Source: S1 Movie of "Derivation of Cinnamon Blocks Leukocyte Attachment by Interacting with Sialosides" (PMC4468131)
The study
The authors perfuse human leukocytes through flow chambers, over cultured endothelial cells or over surfaces coated with adhesion proteins, and test whether IND02, a polyphenol compound from cinnamon bark, affects their attachment.

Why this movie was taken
It is the baseline condition of the monocyte assay, for comparison with movies using TNF-α-activated endothelium, with and without IND02. Human umbilical vein endothelial cells (HUVECs) were grown to confluence on the flow chamber slide and not activated with TNF-α. THP-1 cells, a human monocytic leukaemia line, were preincubated with PBS only (no IND02) for 0.5 h at 37°C, then perfused over the HUVECs at a constant 0.5 dynes/cm². Single greyscale panel; no fluorescent marker is mentioned. The methods give one image every 10 s and a count of adherent cells after 20 min of perfusion; about 121 distinct frames would fit that, but the movie's own start and end times are not stated. No clock or scale bar; flow direction not stated.

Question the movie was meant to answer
How do THP-1 cells behave when they flow over HUVECs that have not been activated, and do any roll on or attach to them?

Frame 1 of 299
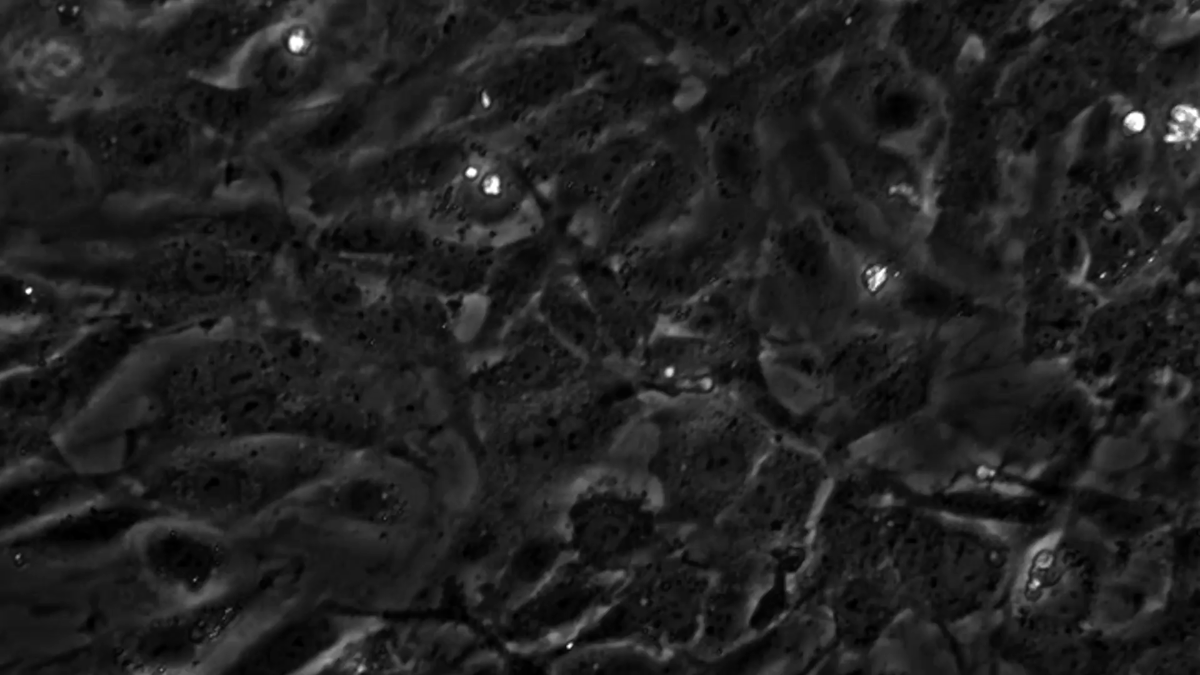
The endothelial cells form a confluent, resting monolayer, the surface that monocytes would have to grip to leave the blood. In this unlabelled, phase-contrast-like view, flat polygonal to elongated HUVECs abut and partly overlap across the field; in the close-up, oval nuclei with dark nucleoli sit in thin, granular cytoplasm. The cells show no consistent alignment.

In inflamed vessels, TNF-α drives NF-κB-dependent expression of E-selectin and VCAM-1 and raises ICAM-1. Selectins, and VCAM-1 binding the integrin α4β1, slow monocytes into rolling; chemokines then activate integrins for firm arrest. Resting HUVECs carry little E-selectin or VCAM-1 and only modest ICAM-1, so THP-1 cells, although they bear α4β1 and β2 integrins and selectin ligands, should find few partners. The 0.5 dynes/cm² shear is gentle, so even weak bonds could have a chance to hold; this run therefore sets the background capture level.

For now, no THP-1 cell can be identified with confidence. The few small, highly refractile bodies, some clustered or irregular, are probably rounded or dying endothelial cells and debris, though an occasional one could be an attached monocyte. A single frame cannot separate these from cells in transit; whether they stay put will tell.

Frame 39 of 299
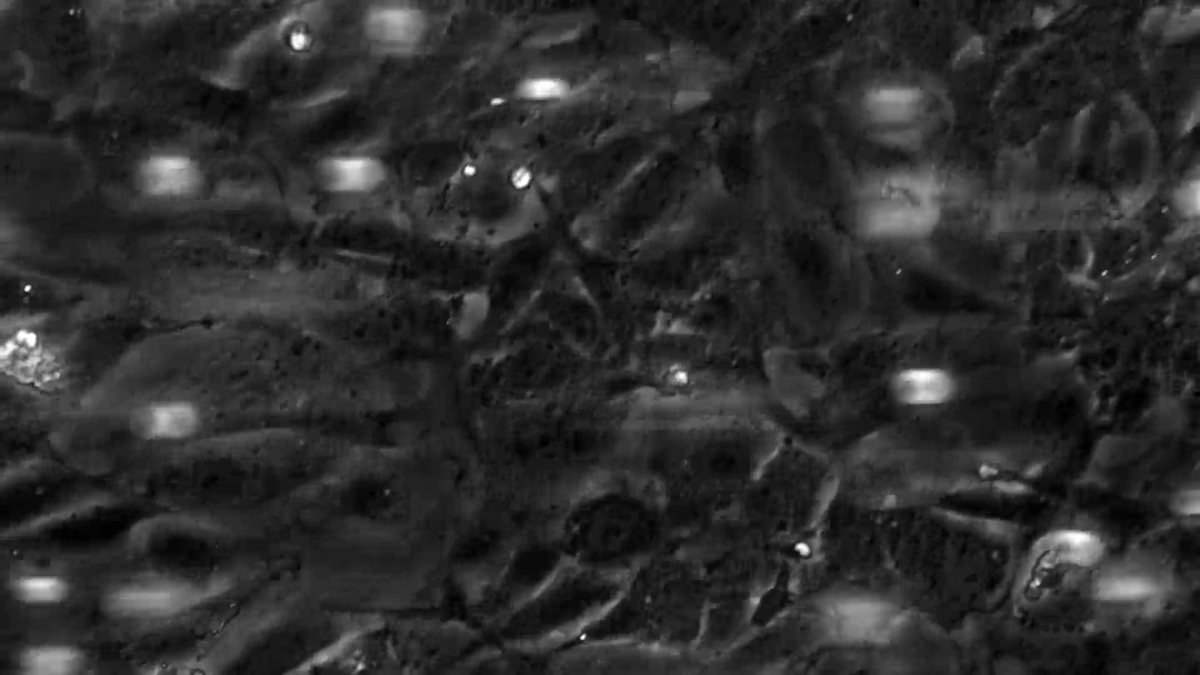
THP-1 cells are now streaming over the resting endothelium, and I see none clearly captured. Each bright body smeared along one shared axis is probably a monocyte displaced during the exposure; more are in view by the end of the interval, yet none is clearly retained from one sampled view to the next. The compact smears are probably slower cells near the monolayer, and the long, faint ones faster cells higher in the flow, where fluid velocity is greater. Passage close to the HUVECs without arrest fits scarce E-selectin and VCAM-1, although brief tethers could be missed at this sampling.

A granular clump has lodged on the monolayer and stays, as does a small round body, but the clump's irregularity and the body's small size suggest debris rather than spreading monocytes. Several refractile bodies from the first frame have gone, so those at least were not firmly attached. The HUVEC layer remains confluent, with no evident retraction.

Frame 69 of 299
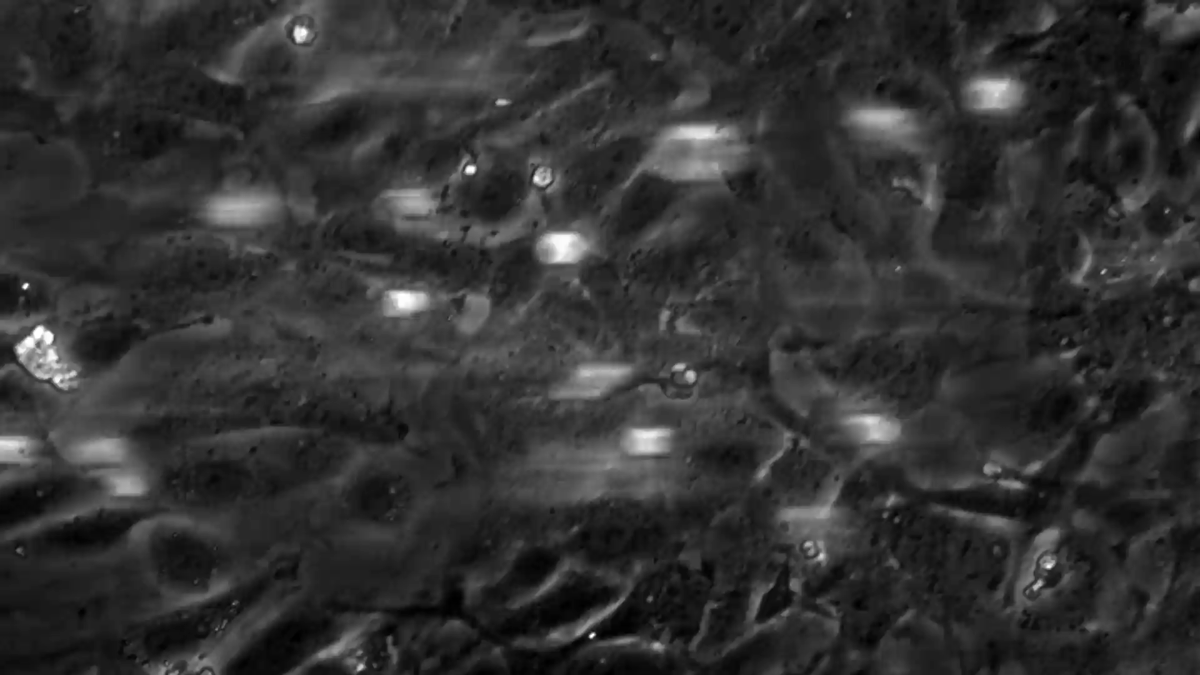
The THP-1 cells keep passing over the resting HUVECs without accumulating. Their number in view falls from over a dozen to a handful, then recovers. Because none holds its place between sampled views, this probably reflects uneven delivery of the suspension, not capture and release. A few less-smeared cells midway were probably slow and close to the monolayer, yet they too are gone by the next view. Loose, brief contacts remain possible, but no bond lasts, as expected if E-selectin and VCAM-1 are scarce.

What does hold is a small set of compact refractile bodies and the granular clump. Most of the bodies are smaller than the streaming monocytes and none spreads, so I still favour debris or endothelial blebs. The clump and one small body have shifted slightly in the same sense along the streak axis and remain attached, probably dragged by shear on flexible anchors. The HUVEC layer stays confluent.

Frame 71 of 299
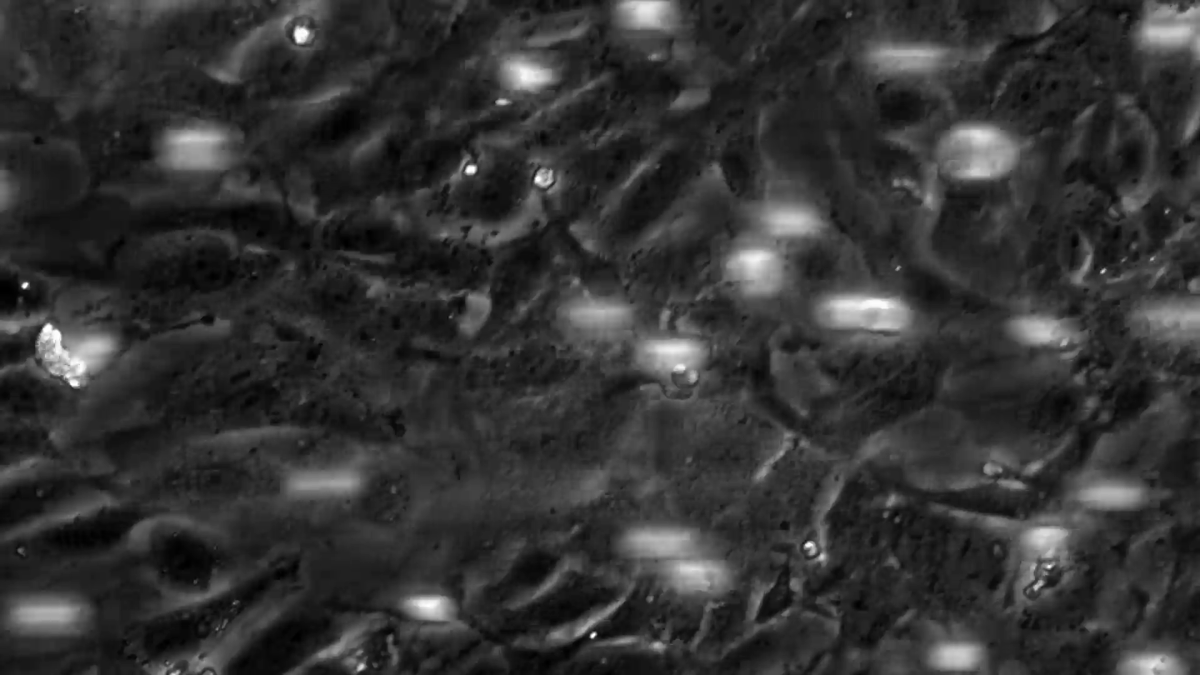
The THP-1 cells in view have been replaced by another wave, with no visible capture by the resting HUVECs. The monocytes briefly seem to stand still because an image is repeated, so that pause is not arrest. At the next real change, none of the earlier cells is still in place, and about twenty, slightly more than before, are spread over the monolayer.

Nearly all are smeared along the flow axis, whereas the anchored bodies are sharp. If the images are 10 s apart, freely flowing cells should cross the field between them, while cells rolling at a few micrometres per second should remain as compact, sharp bodies. I see none, which argues against sustained rolling, though not against subsecond tethers.

One monocyte overlaps the granular clump and another the small body near the centre; each may simply be passing above. The clump has tilted and narrowed but holds, probably pivoting under drag. The HUVEC layer is unchanged.

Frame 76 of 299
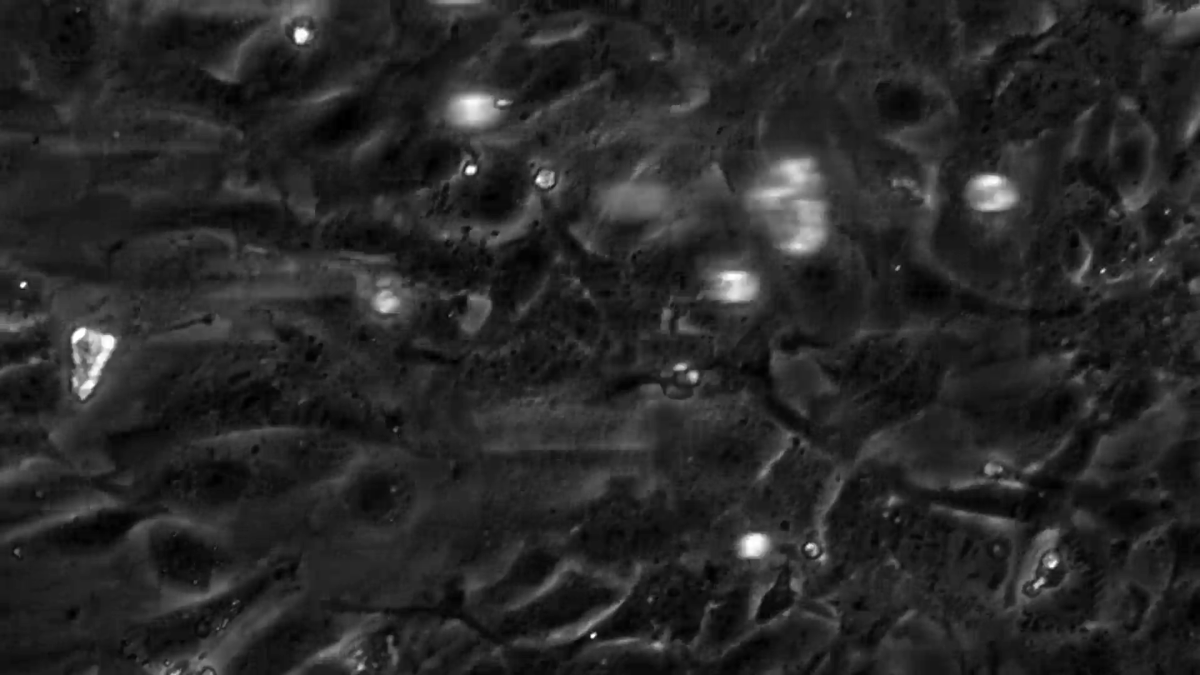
The resting HUVECs still do not hold the THP-1 cells: about twenty monocytes thin to a handful of mostly faint smears, then a small new group arrives, none retained from the earlier wave. The monocytes that overlapped the clump and the small central body have gone, confirming that they were only passing.

Several newcomers are compact and only slightly smeared, including a small granular one, so they are probably travelling slowly near the monolayer. Reduced flow or a brief tether could also explain this, and they must persist to count as captured. A larger, irregular bright mass is probably several monocytes travelling together, as an aggregate or by chance overlap; cell–cell clumping would not require endothelial adhesion.

The clump has narrowed, then broadened into a triangle while moving less than a monocyte's width along the flow axis. That weakens my fixed-anchor reading: it is probably tumbling or creeping over weak contacts. The HUVEC layer remains confluent.

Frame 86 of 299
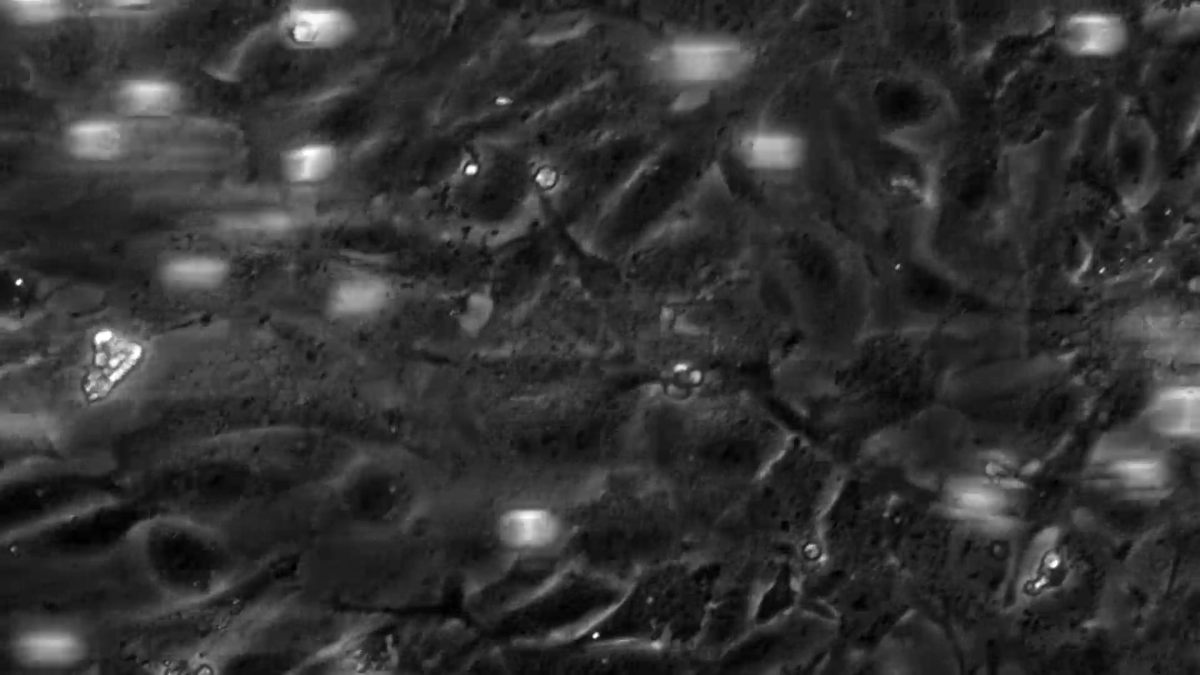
The resting HUVECs fail this test of capture too: every compact newcomer that might have been tethered, including the small granular cell, is gone by the next distinct image, as is the bright mass, so neither cells nor aggregate had arrested. Few monocytes cross for most of the interval, then a wave of about fifteen arrives, again smeared along the flow axis.

One monocyte midway appears as a crisp ring with almost no smear, so it was nearly stationary during the exposure. It may have been moving slowly beside the monolayer or held by a brief tether, but it too is gone by the next real change. Any bond was therefore short-lived, consistent with scarce E-selectin and VCAM-1.

The clump's upper part swings along the flow axis while its base barely moves. This favours pivoting about a basal contact over the creeping I suggested earlier; if drag drives it, flow probably runs the way it leans. The HUVEC layer remains confluent.

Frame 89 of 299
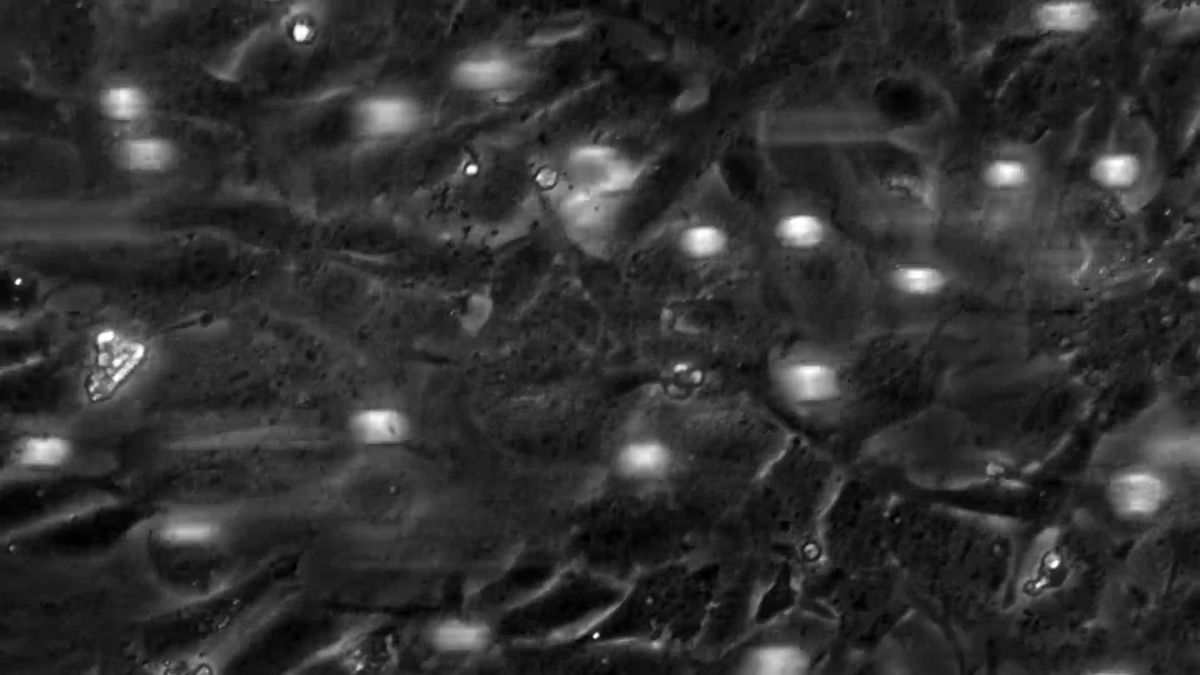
The resting HUVECs still capture no THP-1 cells: after a repeated image, the whole wave is replaced by another of roughly twenty monocytes. Two newcomers lie close to where earlier monocytes were. Both are smeared, so they were moving during the exposure and are probably different cells passing by. The monocyte that overlapped the small body near the upstream-side clump's end of the field has also gone, leaving that body in place.

Many newcomers, including a group over the central endothelium, are brighter and less smeared than the last wave, so they are probably slower and nearer the monolayer. A long, faint streak in the same image shows another cell moving much faster, which fits shear flow in layers and argues against a general halt. Slow passage alone is not rolling; that would need cells to reappear a short distance downstream.

A diffuse double mass beside a small anchored body may be a monocyte pair or aggregate above the focal plane. The clump barely moves, and the HUVEC layer remains confluent.

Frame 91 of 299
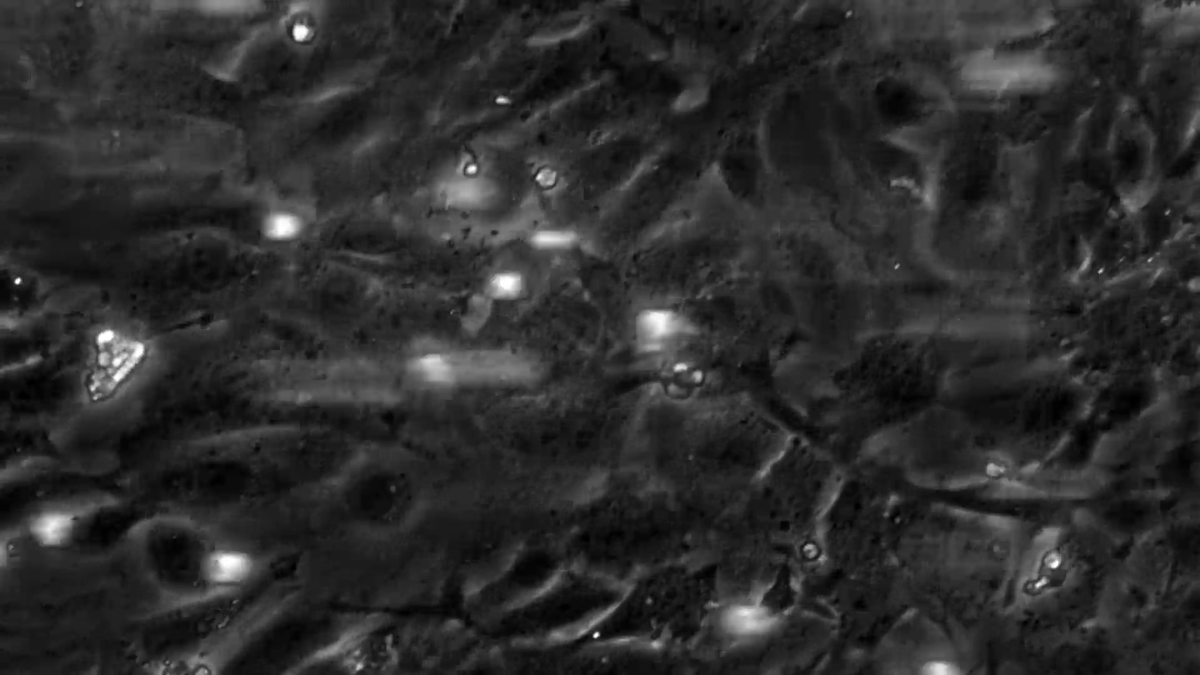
The resting HUVECs again let a whole wave of THP-1 cells go. After one repeated image, all of the roughly twenty monocytes are gone, including the bright, slow group over the central endothelium. About half as many are now in view, and none can be matched convincingly to an earlier cell a short way along the flow axis. The slow group was therefore probably skimming the monolayer, without bonds lasting enough for arrest or slow rolling. The diffuse double mass has also gone, so it was in transit, and the small body beside it remains.

One monocyte shows a compact bright core within a long, faint streak. It may have paused on a brief tether during the exposure, though a slow cell overlapping a faster one would look the same. Another lies beside the small central body and must persist to count as captured.

The clump and HUVEC layer are unchanged. My "upstream" label last time was premature, since flow direction is not established.

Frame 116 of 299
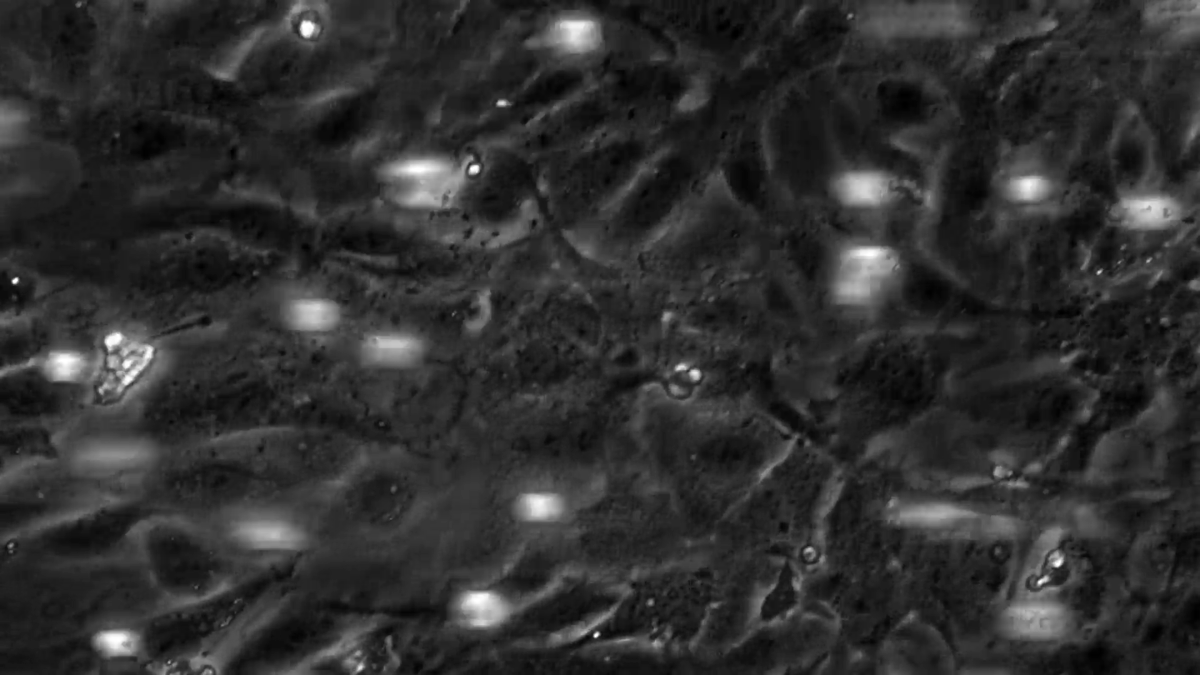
The resting HUVECs still hold no THP-1 cell, and one of the small bodies that had been attached has now come off. The monocyte with the bright core and the one beside the central body are both gone by the next view, so neither had arrested. Monocytes later overlap the clump twice without staying on it. Delivery falls to only a few cells, then a fresh wave of about seventeen arrives, still smeared along the flow axis.

The lost body had already slid about one and a half monocyte widths along the flow axis since the first image, away from its small neighbour, so its grip was weak. A large, bright, irregular ring, probably a monocyte or small aggregate, briefly overlaps it. The body is still there after the ring leaves but is gone by the second view after that. A collision may have weakened its hold, or steady shear may have finished pulling it free; the images cannot separate these.

The clump shifts slightly in the same sense. A third small body shifts too, but the HUVEC border beside it moves the same way, so the endothelial cell may be carrying it. A narrow dark seam shows near the vacated site, close to where a dark cell border ran in the opening images, so it is probably uncovered rather than newly opened.

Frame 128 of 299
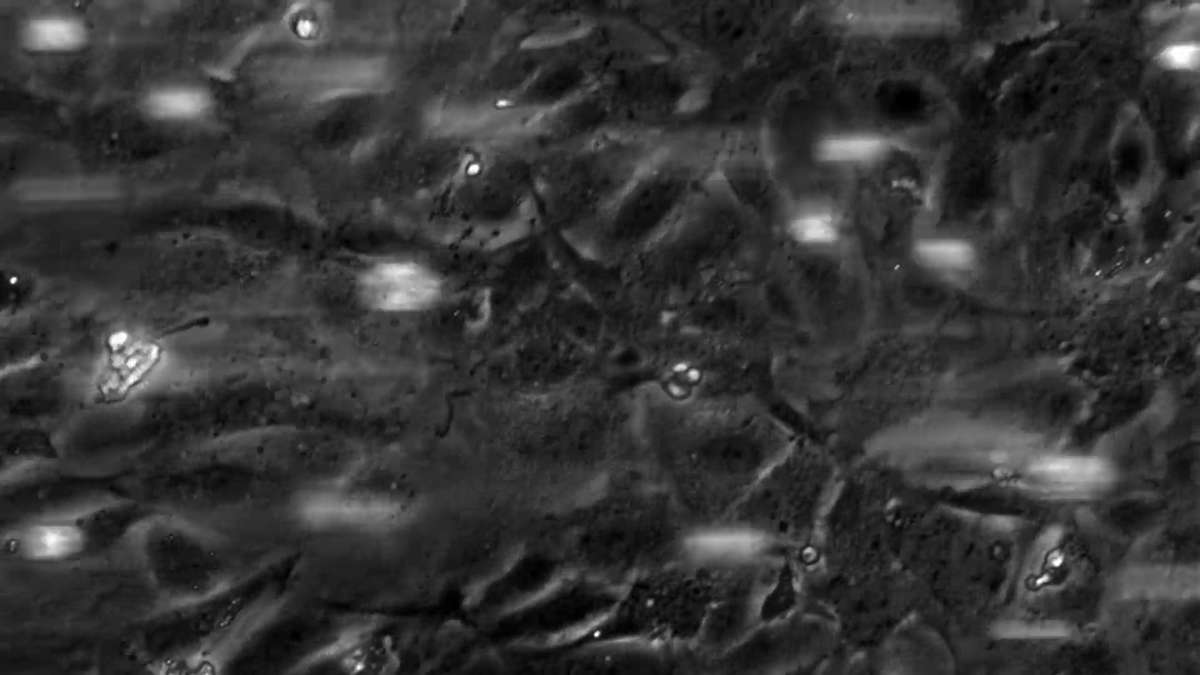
The resting HUVECs slow a few THP-1 cells at most, and hold none. The previous wave is gone after one repeated image. Over the next views several monocytes appear as crisp rings or compact round bodies, nearly stationary during the exposure, yet none keeps its place or reappears convincingly a short way along the flow axis. Others in the same images are strongly smeared, so flow had not stopped: these were probably cells skimming the monolayer or on brief tethers. Such contacts now look less exceptional than I implied, but are still too short-lived to support arrest. Delivery dips, then about sixteen cells arrive, again mostly smeared.

The dark seam between HUVECs near the vacated site is now fully in view as a branching band, but it does not clearly widen. It keeps much the same width from view to view, and a dark border already ran there before the lost body slid over it. The endothelial edges may be reshaping slightly, though phase contrast alone cannot show exposed substrate; no monocyte settles on it. The clump leans marginally further along the flow axis, its base still held.

